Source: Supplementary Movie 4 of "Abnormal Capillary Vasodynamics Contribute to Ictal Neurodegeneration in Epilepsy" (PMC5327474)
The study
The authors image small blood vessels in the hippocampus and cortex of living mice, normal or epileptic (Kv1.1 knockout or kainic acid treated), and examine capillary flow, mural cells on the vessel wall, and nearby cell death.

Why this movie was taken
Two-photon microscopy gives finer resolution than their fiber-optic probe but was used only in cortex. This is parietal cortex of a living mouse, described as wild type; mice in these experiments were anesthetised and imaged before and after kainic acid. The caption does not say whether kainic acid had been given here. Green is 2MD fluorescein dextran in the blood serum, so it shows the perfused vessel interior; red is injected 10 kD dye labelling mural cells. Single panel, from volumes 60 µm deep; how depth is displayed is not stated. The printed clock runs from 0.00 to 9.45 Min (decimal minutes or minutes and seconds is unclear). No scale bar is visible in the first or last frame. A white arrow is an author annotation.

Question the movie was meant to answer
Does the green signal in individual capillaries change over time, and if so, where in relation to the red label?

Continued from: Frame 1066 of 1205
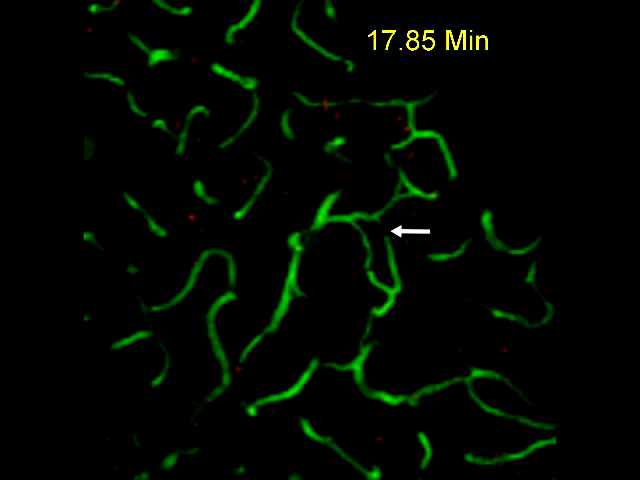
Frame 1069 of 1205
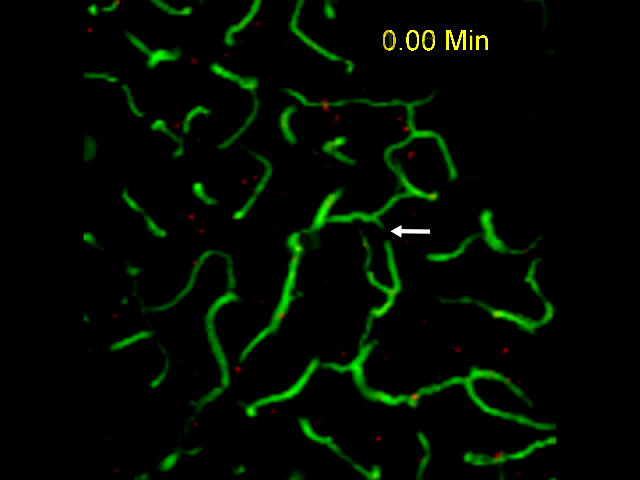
The capillaries did not reperfuse: the recording has restarted from 17.85 to about 0.00 min, with faint overlap in the digits, so this is the true starting state. At the authors' fourth site, plasma already stops in the gap at time zero. The parent's side-branch stub then reaches further toward the lower capillary, whose upper end sits slightly lower than at the end. Over the recording the gap therefore persists but shifts toward the parent vessel by roughly half a lumen width. A lodged blood cell or a change in sampled depth could move it this way, whereas a fixed pericyte constriction should stay put, and no clear mural-cell spot lies in it.

The neighbouring branch starts detached, with mural-cell label on its thin upper lumen, and ends joined with that label nearly gone. The forked vessel's upper arm does the reverse, starting wide with label on it and ending thin. Mural-cell label thus still does not predict filling, although local relaxation in the branch remains possible.

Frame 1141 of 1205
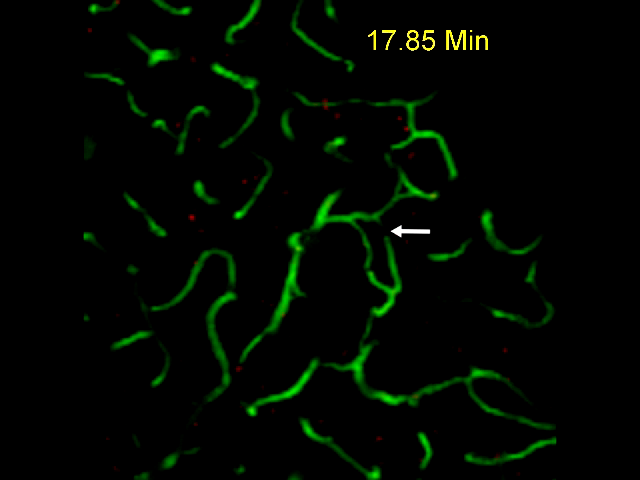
The capillary below the authors' fourth site stays filled with plasma throughout this replay, even at 0.00 min, when both links to the central vessel's side branch look interrupted. Plasma could enter from the lower network or sit there without moving, or a link may exist outside the sampled depth; dextran filling alone does not show flow.

The two links then behave differently. The neighbouring branch is joined by 1.05 min and thicker by 3.15, when the mural-cell label near its top has faded to about a third, so its opening and much of the label loss are early and separate from the late shift. Brief relaxation or better inflow remains possible, but label falls by nearly half across the whole network in those minutes, so its loss here says little about this cell. The marked gap never closes, and no mural-cell spot appears in it.

The upper loop seems to gap at 3.15 as well as near 11.55, and is filled at 6.30. A tail appears below the nearby curved capillary at 9.45 to 12.60 but not at 3.15, so the loop can lose plasma without it, and either a local loss or a small depth shift could be at work. The hooked vessel's late dimming and the loss of off-vessel label again coincide by 17.85.

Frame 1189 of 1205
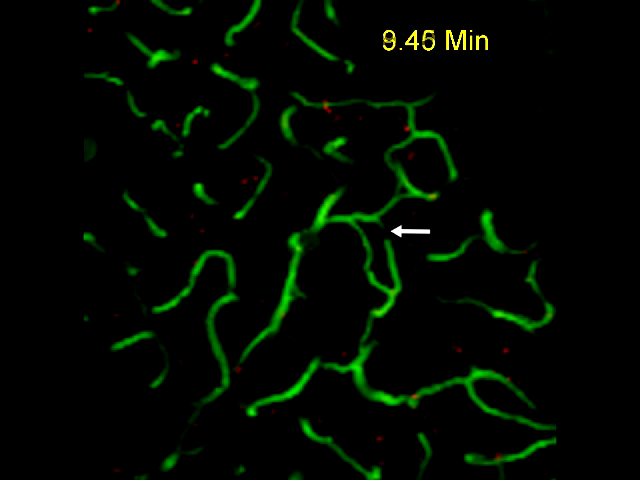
The capillaries did not refill. The recording twice returned from 17.85 min to its later half, and the overlapping 8.40 and 9.45 digits mean the current lumens blend two neighbouring time points. At the authors' fourth site, plasma never bridges the gap between about 9 and 17.85 min. The parent's stub shortens while the lower capillary's tip creeps upward, and no clear mural-cell spot lies between them. A lasting interruption is possible, but so is a link outside the sampled depth.

The curved vessel's outer arm is more suggestive. It is thin beside its mural-cell spot around 9.45, fuller at 10.50, interrupted near the spot at 11.55, fuller again by 13.65, thin at 15.75, and fullest without clear label at the end. Brief repeated narrowing there is plausible, though a thin arm at the depth edge could waver similarly. At the third marked site, the plasma bridge beside its spot is present at 9.45, wavers, is strongest at 13.65 and then lost, on a different schedule from the arm.

The late fading again coincides with dimming of off-vessel label near the forked vessel, favouring tissue movement.

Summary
Cortical capillaries deliver red cells and plasma through narrow endothelial tubes with mural cells on their walls. This movie replays one recording, 18 volumes from 0.00 to 17.85 decimal minutes, so its repeats add no independent evidence. Most larger lumens stayed filled with dextran, without obvious leak, while thin branches varied. The branch below the central vessel joined by 1.05 min, and the arch's signal nearly doubled by about 4 min with much less change in width. The lower connecting branch was interrupted from 5.25 to 7.35, and the upper loop was gapped at 10.50 and 11.55. In the last step, 16.80 to 17.85, signal fell by about 15% overall and by 40% or more in the arch, hooked vessel and forked vessel's upper arm; the arch and hooked bend dimmed at nearly unchanged width, while a few segments gained. Mural-cell label halved, on and off vessels, so tissue probably moved in depth. Local filling changes are plausible; constriction is unproven.

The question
Partly answered. Plasma signal in individual capillaries does change, and some thin segments change while larger neighbours hold steady. Four sites are marked. At the hook-shaped capillary a gap fills between 14.70 and 16.80 min near a persistent mural-cell spot. The arch brightens beside a persistent spot (frames 760 and 829), then dims at the end. At the third site a faint plasma bridge beside a fixed spot comes and goes. The fourth gap never closes and holds no clear spot (frames 1066 and 1189). Filling therefore changes beside label at three sites, but the connecting branch and loop break with none at the gap. In the study's own seizure movie, a lumen beside a mural cell narrows by nearly half while an adjacent stretch keeps its width; the arch shows no such pinch. Pericyte activation in other work narrowed capillaries by only about 8% yet cut flow by 42% [PMC7201096], which this movie could miss. Depth movement, unknown drug status and the absence of flow measurements prevent attributing changes to mural cells.

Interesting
1. The bridge at the third marked site is filled at 1.05 to 3.15 min, absent at 6.30 to 8.40, present at 9.45, strongest at 13.65 and lost from 14.70, while its mural-cell spot stays in place. Confidence is high that the signal changes, low on cause. Fast imaging through a deeper stack, with a calcium reporter in the mural cell, would test contraction.

2. The lower connecting branch lost and regained its plasma column within two to four minutes, and the break moved along it, without label at the break. Lodged or passing blood cells could do this, although most cortical stalls in other work lasted under 8 s [PMC10495839]. Confidence is moderate that the change is local, low on cause. Labelled blood cells and fast line scans would test it.

3. As the arch filled, a faint vessel meeting its lower end dimmed, and in the last step both reversed together. Flow may have switched between connected paths, but a return to the first sampled depth explains it more simply. Confidence is moderate. Red-cell velocity in both arms, with depth-registered stacks, would separate these.

